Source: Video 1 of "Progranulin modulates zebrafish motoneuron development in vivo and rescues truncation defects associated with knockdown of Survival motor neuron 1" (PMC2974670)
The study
The authors change the level of the secreted growth factor progranulin-A in zebrafish embryos, by injecting antisense morpholinos and/or mRNA at the 1- to 2-cell stage, and examine the motoneurons of the spinal cord. They also test how embryos behave when touched, to ask whether any change in motoneurons has a functional counterpart.

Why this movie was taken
It is the wild-type reference for the touch test at 48 hours post-fertilisation (hpf), to be compared with movies of treated embryos. The frames are a single greyscale view, 640 by 480 pixels, with several whole embryos in the field at the start. There is no fluorescent marker, stain or colour code. No clock or scale bar is printed, and the frame rate, magnification and touching tool are not stated. Many frames in the file are repeats (about 139 of 254 are distinct), so an unchanged frame need not mean that an embryo was still.

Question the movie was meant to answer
What does each wild-type embryo do before, during and after being touched, and does its position or posture change?

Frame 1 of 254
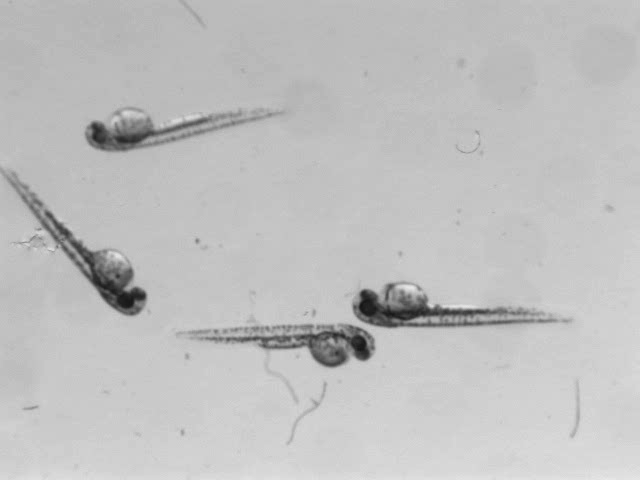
Four wild-type embryos lie at rest, out of their chorions, each carrying the circuit the touch will test. In zebrafish of this age, Rohon-Beard neurons sense touch on the trunk and tail, and trigeminal neurons sense it on the head. They excite spinal interneurons and hindbrain reticulospinal cells, including the Mauthner cell. These drive motoneurons, whose axons leave the cord in each segment to release acetylcholine onto the myotomes. Crossed glycinergic inhibition silences one side while the other contracts, so a fast body bend gives way to alternating tail beats and the embryo swims off. Since progranulin-A is manipulated in the companion movies, this one sets the normal response; a weak escape there could reflect motoneuron defects, but also sensory or muscle faults.

The embryos fit the stated 48 hpf: their eyes are darkly pigmented, melanophores line the trunk, and a large yolk still feeds them. They lie on their sides, as expected before the swim bladder inflates and balance matures. All four trunks are nearly straight, with no bend to suggest one-sided contraction, though a single frame cannot prove stillness. No touching tool is identifiable, so this is probably the baseline before stimulation.

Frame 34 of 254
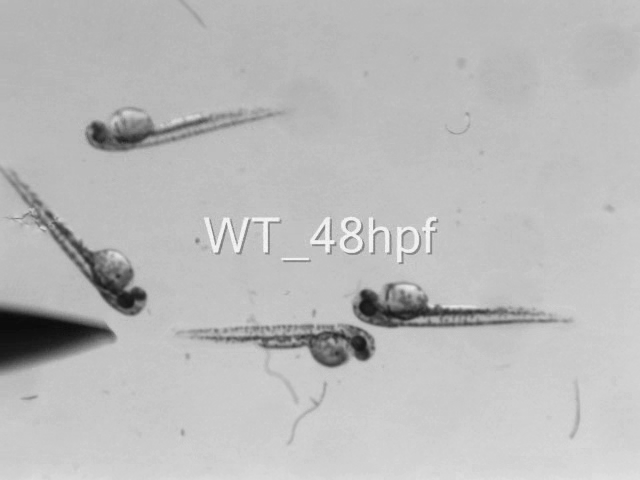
The embryos' motor circuits stay quiet while the touching tool approaches: all four keep the same position and straight posture, with no visible bend or tail beat. This extends the baseline from a single image to an interval, though frames are sampled and a brief twitch could be missed. Quiet is expected at this age, because in zebrafish the spontaneous coiling of the first day has faded and swimming mostly waits for a stimulus.

The dark tip comes close to the head of the embryo nearest it, then passes on toward the tail of its neighbour, without clear contact with either. The lack of response fits a circuit that needs skin deformation to fire Rohon-Beard or trigeminal endings. A looming shape probably means little yet, since visual responses in zebrafish appear around the third day. Loose debris drifts slowly beside embryos that stay put, so this gentle water movement is also not enough to trigger escape.

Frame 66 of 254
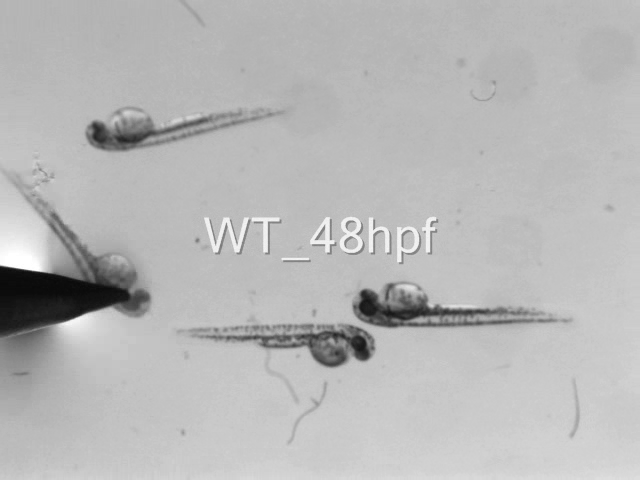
The nearest embryo's touch circuit has still produced no visible escape, although the tool now overlies the back of its head, roughly at the hindbrain. The tip slides from beside the neck to that level while the trunk stays almost straight, with no C-bend or tail beat. Bright halos appear around the tool partway through, probably where it dips through the water surface. It was therefore probably in air earlier, which explains the lack of response better than my earlier point about looming or skin threshold.

At the end, this embryo's head and trunk blur and shift slightly. That could be a push on the skin or the very start of movement, but the curved water surface could also distort its image, so overlap does not prove touch. If contact is made here, trigeminal or anterior Rohon-Beard endings would probably fire, close to their hindbrain targets. The three untouched neighbours stay still.

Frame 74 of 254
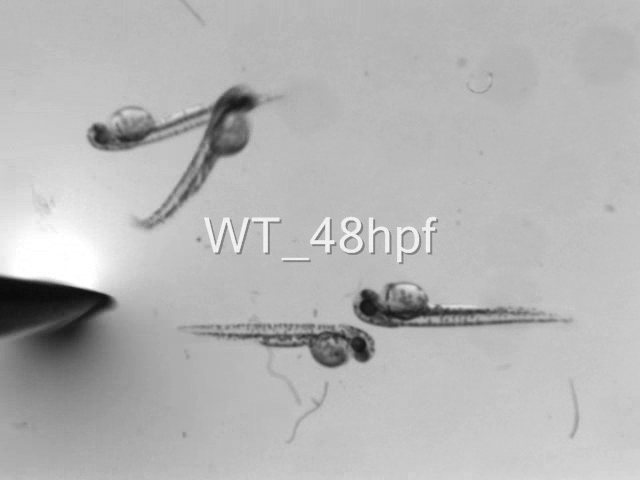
The touched embryo's escape circuit has now fired: it turns by roughly a right angle and travels about one body length, bringing its head across its neighbour's tail. It is still under the tool just before launch, then nearly the whole move falls within a few frames. The smeared, crossing trunk outlines catch several postures in one exposure, fitting fast left-right bending, although the opening C-bend itself is not resolved. This makes real skin contact likely. Trigeminal or anterior Rohon-Beard input probably recruited Mauthner and related reticulospinal cells for the turn, then spinal interneurons drove motoneurons alternately to propel it.

The burst is brief. The embryo soon stays near its new place while its tail goes from nearly straight to curved with a hooked tip, perhaps a last weak beat, though water stirred by the withdrawing tool could contribute. The overlapped neighbour does not escape; the two may lie at different depths, or contact may be too gentle. The other two embryos stay still.

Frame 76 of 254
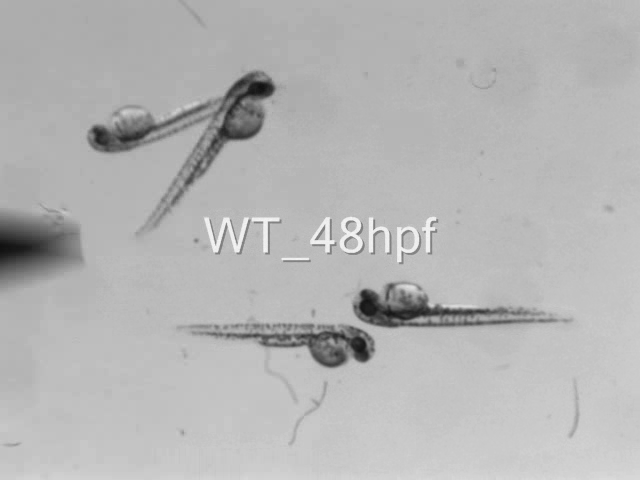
The escaping embryo is finishing its swim: its hooked tail straightens while its head and yolk slide forward by roughly a tenth of a body length. Its blurred head and tail tip become sharp, so it has slowed, although one still image cannot prove rest. The straightening coupled to forward travel supports a last weak tail beat. Motoneuron drive is probably fading, with relaxing muscle and the springy notochord returning the trunk to straight. Its yolk bulges to one side of the trunk, so it is ending the bout on its side rather than upright. Lifting the tool could add some flow, since its bright halo vanishes and debris beside it shifts, but the other two embryos do not move.

The overlapped neighbour keeps its head and yolk in place. Its tail tip no longer shows beyond the escaper's head, and its trunk slopes slightly more; the tail is probably hidden or nudged. Even so, it does not launch an escape.

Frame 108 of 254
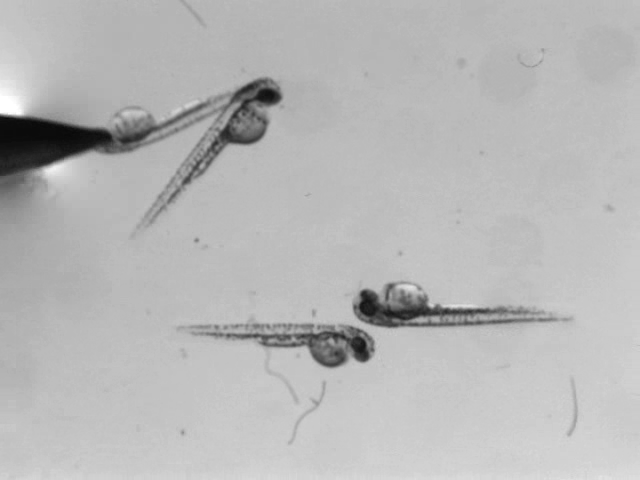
The first embryo's escape has ended. After a last small shift of its head and yolk early in the interval, it holds a straight trunk across its neighbour with no further tail beats. This supports the fading motoneuron drive suggested earlier: in zebrafish a brief touch triggers a self-limiting swimming bout, and the muscle then relaxes.

The overlapped neighbour is now the target, but its escape circuit has not visibly fired. The tip reaches the edge of its head, then advances over the eye and head toward the yolk, while the yolk stays put and the visible trunk shows no bend. The bright halo returns only after the tip first lines up with the head, so that first alignment was probably above the water. Overlap again does not prove touch. If the tip presses the skin here, trigeminal endings would be the likely sensors, sending input to the hindbrain escape neurons. The other two embryos remain still.

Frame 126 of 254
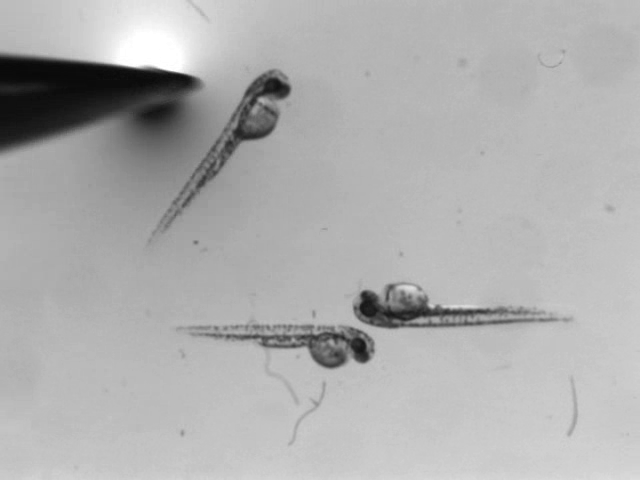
The second embryo's escape circuit has now fired: it swims out of view, pulling its tail from beneath the first embryo. It holds still under the tip at first, then within a few frames its head and yolk blur beyond the tool and its tail leaves two separate faint outlines. Those outlines fit fast side-to-side bending, driven by motoneurons firing alternately, though the opening bend is again unresolved. With the tip at the head, trigeminal endings probably triggered it through hindbrain escape neurons. Its earlier stillness therefore reflected absent or subthreshold contact, not a failed motor circuit. It leaves the field, so this bout's full length cannot be measured.

The first embryo shifts slightly but keeps a straight trunk without tail beats. Debris drifts nearby too, so the swimmer's wake and the moving tool probably carry it passively. The tip now nears its head and trunk without clear contact or escape. The other two embryos stay still, so the nearby escape did not trigger theirs.

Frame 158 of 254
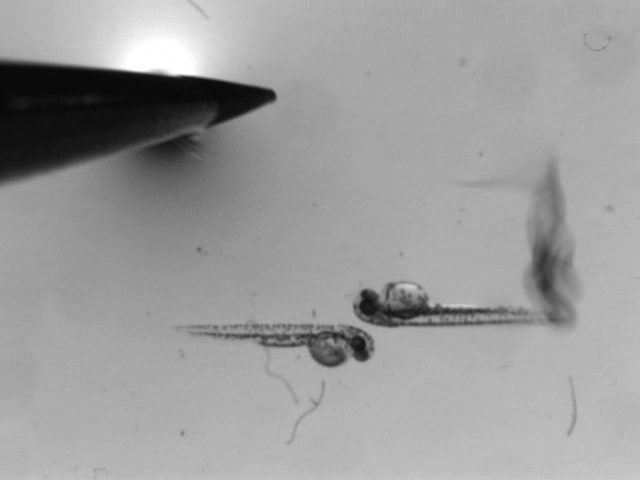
The first embryo's escape circuit has fired a second time, so its sensory endings, motoneurons and muscle had recovered from the earlier bout. It stays in place while the tip lies over its head. Its trunk looks kinked as the tool moves in, but is straight again soon after, so that was probably distortion by the water surface, not a contraction. The launch then falls between two successive distinct images, and the embryo can be followed as a blurred body beside the tool and onward, about one and a half body lengths within about five frames.

Its heading does not reverse in one step. Its body first curves through roughly a quarter turn beside the tool, and the dense head-and-yolk end keeps swinging the same way over the next two images until it points nearly opposite to its former heading. The opening bend therefore probably gave only part of the turn, with the rest added by unequal left and right bends during the swim. Each image smears the tail into separate streaks at steep angles to the trunk, as expected from large, fast, alternating contractions. A head touch probably excited trigeminal endings, which drove the turn through hindbrain escape neurons and the spinal cord.

The swimmer overlaps a resting embryo's tail tip, yet neither resting embryo has visibly responded.

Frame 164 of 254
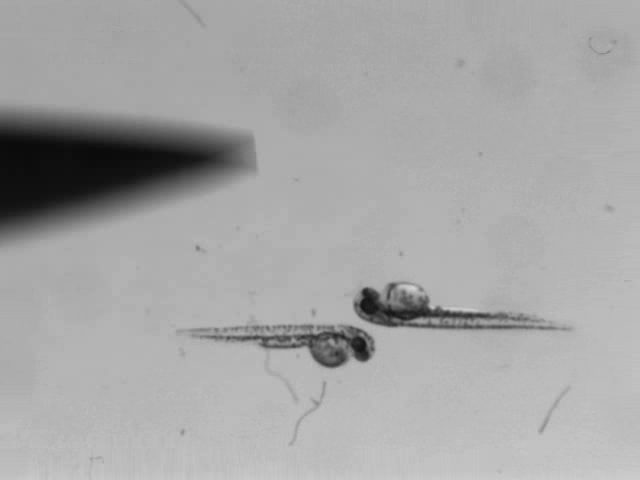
The first embryo's second escape keeps running at full strength, carrying it past its resting neighbour's tail and out of view. It covers roughly three-quarters of a body length between successive distinct images, with the dense head-and-yolk end leading and the curved trunk and tail smeared into several outlines. That fits left and right motoneurons still firing alternately to drive tail beats. Its first bout carried it only about one body length before fading, and this one exceeds that, so one wild-type embryo can give bouts of different lengths. Touch strength or collision with its neighbour might explain the difference; its end cannot be measured off-screen.

The neighbour's tail shifts slightly in the swimmer's direction while its head and yolk stay put. Nearby debris turns at the same time, so wake or a light brush probably moved the tail passively. Any Rohon-Beard input was evidently below the escape threshold. The other resting embryo also stays still as the tool is lifted from the water.

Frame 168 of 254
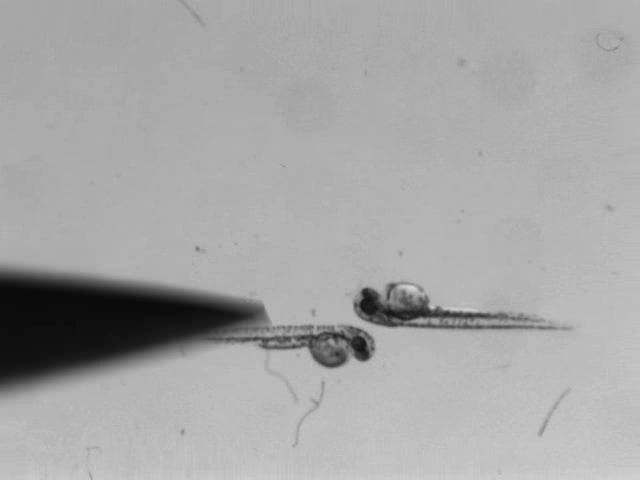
The two remaining embryos' motor circuits stay quiet as the tool moves in over the tail of the one that the swimmer did not cross. Its head, yolk and visible trunk hold their position and straight posture, with no bend or tail beat. The other embryo, whose tail was just nudged, also keeps a straight trunk, and its tail stays slightly displaced where the swimmer left it. The earlier wake or brush has therefore not set off a delayed escape, and the lasting shift supports passive pushing rather than a contraction. The tip now overlies the target's tail and hides its end. The tool's edges have sharpened, so it is probably being lowered toward the embryo, but the bright halo that earlier marked entry into the water is absent. Most likely it has not yet reached the skin, and this is a fresh baseline rather than a failed response.

If the tool touches here, Rohon-Beard endings would be the likely sensors, unlike the trigeminal input suspected in the earlier head touches. In younger zebrafish, at 30-34 hours, stimulating more posterior Rohon-Beard neurons gives a smaller opening turn than stimulating anterior ones [PMC4904276].

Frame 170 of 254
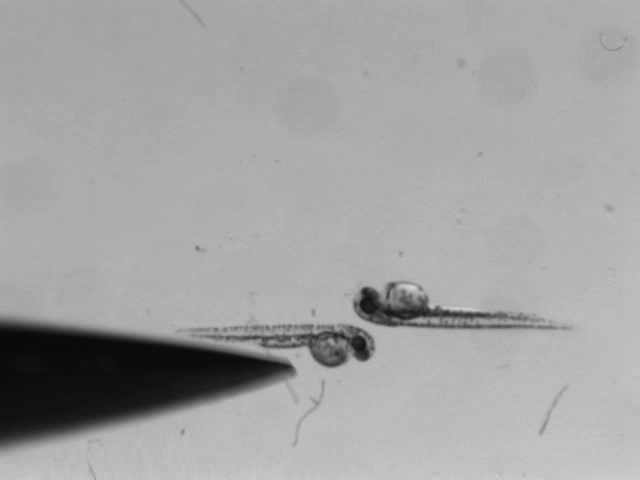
The two remaining embryos' escape circuits stay quiet while the tool sweeps across one of them, from the dorsal to the ventral side of its trunk. Its head, yolk and trunk hold their place, and the tail end that was hidden is now in view, straight and unbent, so no tail contraction was being masked. Only one new image separates these moments, so a very brief twitch could be missed, but a completed escape would have displaced the embryo.

Crossing the body without moving it supports my view that the tool is still above the water, again with no bright halo. The tail touch I anticipated therefore probably did not happen, and this is not evidence of insensitive Rohon-Beard endings. The tip now lies beside the yolk and its extension, pointing toward the head end, so a touch there could excite Rohon-Beard or trigeminal endings, depending on where it lands. The other embryo is unchanged.

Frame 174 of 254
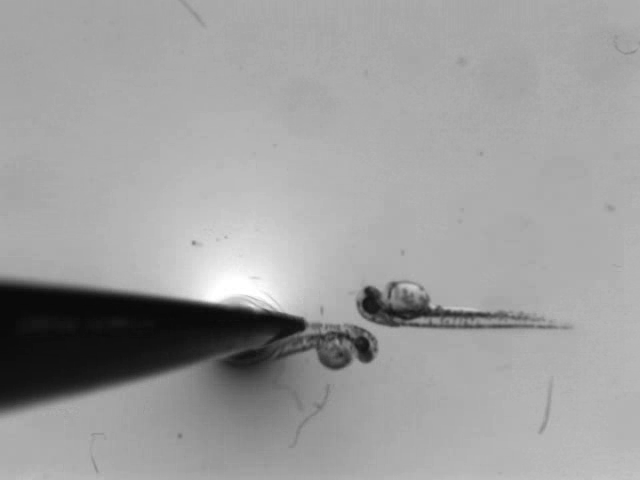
The targeted embryo's escape circuit has still not clearly fired, although the tool has now probably entered the water: the bright halo returns as the tip moves from the ventral side over the mid-trunk. The trunk looks arched dorsally while the tool is ventral, then displaced ventrally once the tool lies over it. The flip with tool position points to refraction at the dimpled water surface. The embryo also lies on its side, so one-sided myotome contraction should bend it mainly toward or away from the viewer, not dorsally or ventrally.

Its head and yolk shift only slightly, and its neighbour shifts a little too, so water movement probably carries both. Curved streaks flank the tool where the trunk and tail are hidden; these are probably distorted images of the body, but the first tail bend cannot be excluded. If the skin is pressed here, Rohon-Beard endings would be the likely sensors. The neighbour keeps its straight posture.

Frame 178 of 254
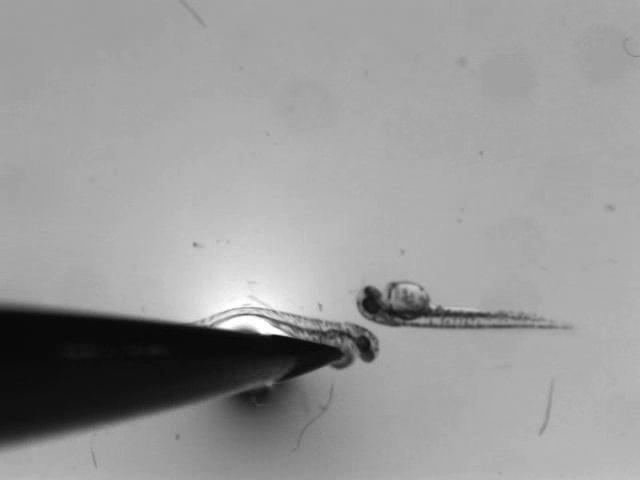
The targeted embryo's escape circuit still has not visibly fired, even as the tool slides off the mid-trunk, across the body toward the ventral side, until its tip lies over the yolk. The head stays in place and the trunk forms a single outline, unlike the smeared, multiple outlines of the earlier swims, so there is no sign of alternating motoneuron drive.

The trunk now looks strongly arched dorsally around the bright halo. The tool moved ventrally, so pushing the body along should not bow it the opposite way, and the faint streaks seen beside the tool earlier grow into this arch as it moves. This supports refraction at the dimpled water surface and makes the streaks unlikely to have been a first tail bend, though the hidden tail could still move slightly.

If the tip presses the yolk skin, Rohon-Beard or trigeminal endings could sense it, but overlap does not prove contact. The neighbour stays still.

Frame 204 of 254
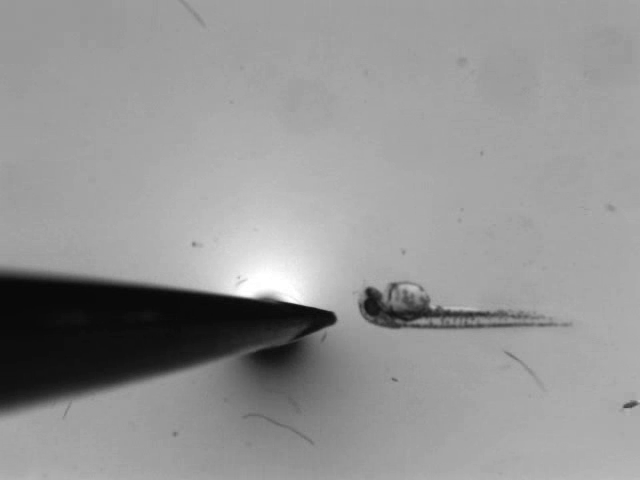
The third embryo's escape circuit has now fired, and it swims out of view. It stays put while the tip moves over its yolk and then to its head. Within a few frames its head and yolk blur into two dense patches either side of the tool, probably a fast opening bend or turn. About a body length on, it streaks past the ventral side of its former position, dense end leading and trunk and tail smeared into several outlines, as expected from alternating motoneuron firing. Trigeminal endings are the likely trigger, so its earlier quiet reflected absent or subthreshold contact. Its final heading is close to the original, so any opening turn was small or countered by later bends. The apparent trunk arch shifted with the tool until launch, again favouring refraction.

The last embryo stays still and straight, although nearby debris is swept into new orientations and the tip now lies just ahead of its head. Wake and a nearby tool are evidently not enough to trigger its escape.

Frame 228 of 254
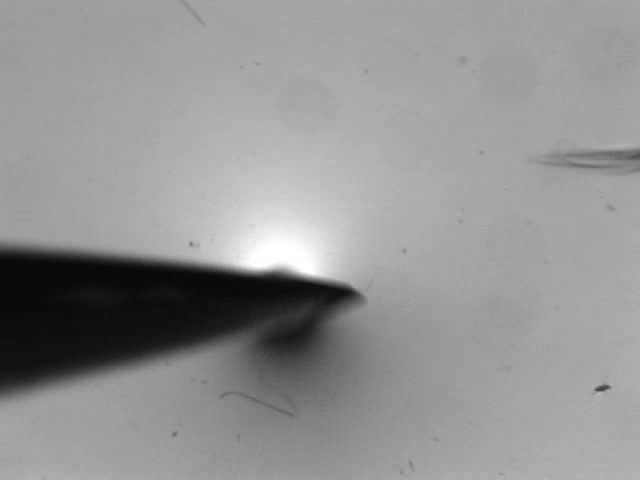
The last embryo's escape circuit has now fired, so all four wild-type embryos have answered the tool by swimming. This one stays still and straight while the tip reaches its snout and overlaps the front of the head. It then launches abruptly and is more than a body length away within about four frames. In the first blurred image it has already turned well past a right angle, and it swings further as it swims, so that its tail trails toward the tool and its heading has nearly reversed. Trigeminal endings probably triggered Mauthner and related reticulospinal cells, which would drive such a large opening turn, though the C-bend itself is not resolved.

Mid-swim, its body forms an S, with opposite bends toward head and tail. This fits motoneurons firing in sequence down the cord, with the two sides alternating. Side-to-side bends showing in the viewing plane suggest that it has rolled at least partly upright from its side. The roll is not clearly held, because at the edge of the field its yolk bulges to one side of the trunk, as in an embryo still tilted or falling back onto its side. Only the tail, smeared into several outlines, remains in view, so it is still beating; the bout's end cannot be measured.

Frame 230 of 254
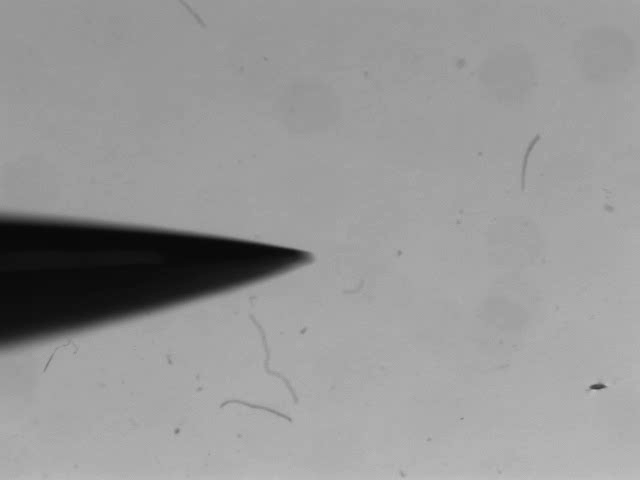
The last embryo's swim carries on long enough to take its tail out of view, so its motoneurons and myotomes kept producing thrust, or it at least coasted, beyond the beating tail seen before. The exit falls between two distinct images, so neither the final tail beats nor the speed can be read, and the end of the bout happens off-screen. The thin curved thread now near its exit path has no eye, yolk or tapering trunk, so it is probably a fibre stirred by the wake, not a body part left in view.

No embryo remains in the field, and the bright halo has gone as the tool is probably lifted from the water. Each wild-type embryo has thus shown the same sequence: quiet before the tool, a sudden launch with the tip over it, then displacement. This implies a working path from skin sensory endings through hindbrain and cord to muscle in all four, though contact force and full swim distance remain unmeasured.

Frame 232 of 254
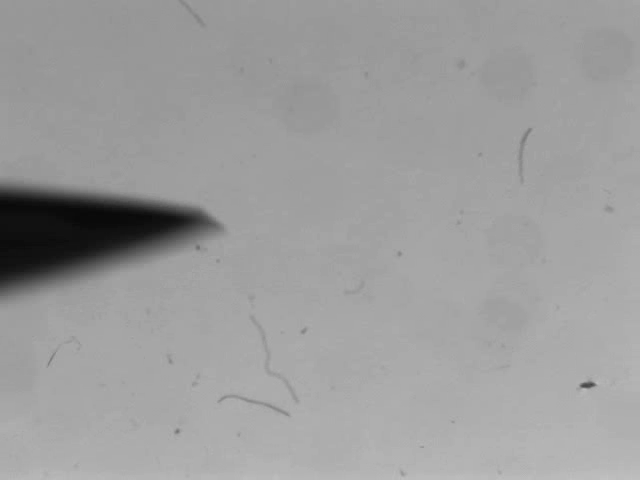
No embryo's behaviour can be read here: none of the four swims back into the field, so the state of their motor circuits is unknown. Between the two distinct images, the only changes are the tool pulling back, its edges blurring as it probably rises further from the focal plane, and a slight drift of debris. Absence over so short a time shows only that the escapes carried the embryos beyond the view. It cannot tell whether motoneurons are still driving tail beats or the muscles have relaxed.

The curved thread near the last embryo's exit path shifts slightly and keeps nearly the same shape, while other particles move in the same general direction. It has no bending of its own, which supports the earlier reading of a fibre carried by residual flow from the swim or the withdrawing tool, not a tail left in view.

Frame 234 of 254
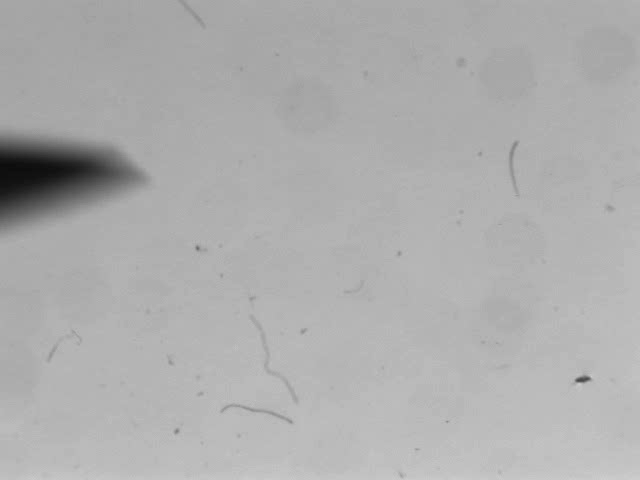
The embryos' motor state still cannot be read, because none of the four has come back into view. This extends their absence by only one new image, since one of the two later frames is a repeat. It shows that no swim has looped straight back, but not whether motoneurons have stopped firing or each embryo is resting on its side again. In zebrafish of this age, a touch usually evokes a single bout that ends by itself and leaves the embryo resting where it stops, so they are probably lying quietly outside the field.

The tool pulls back further and blurs more, so no stimulus is being given. One loose fibre turns slightly and another slides a little the opposite way, while many specks hold their place. This fits weak, uneven residual flow from the last swim or the tool's withdrawal, with no sign of a body or tail at work.

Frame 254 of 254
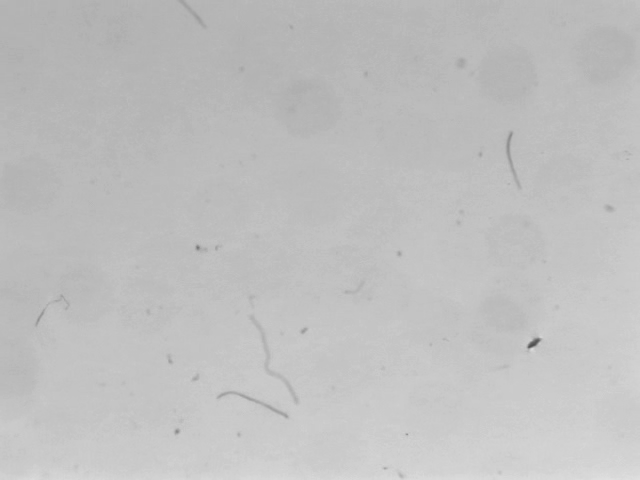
The four embryos stay out of view to the end of the movie, so none of their escapes carries them back within the recorded time. The tool leaves early in the interval and nothing more is stimulated. Whether the motoneurons have fallen silent is still unseen, though self-limiting bouts make rest outside the field likely. Loose particles keep drifting slowly and smoothly after the tool has gone, without jolts that would suggest a swimmer close by. Since debris also drifted before the first touch, some of this flow is probably background current, not just residual stirring as I suggested earlier.

The wild-type reference is therefore five launches from four embryos, one responding twice, each following quiet posture and ending in displacement. A treated embryo that twitches without travelling, or stays put, would differ clearly from this. Such a defect would fit faulty motoneurons, but touch behaviour alone could not exclude sensory, hindbrain or muscle causes.

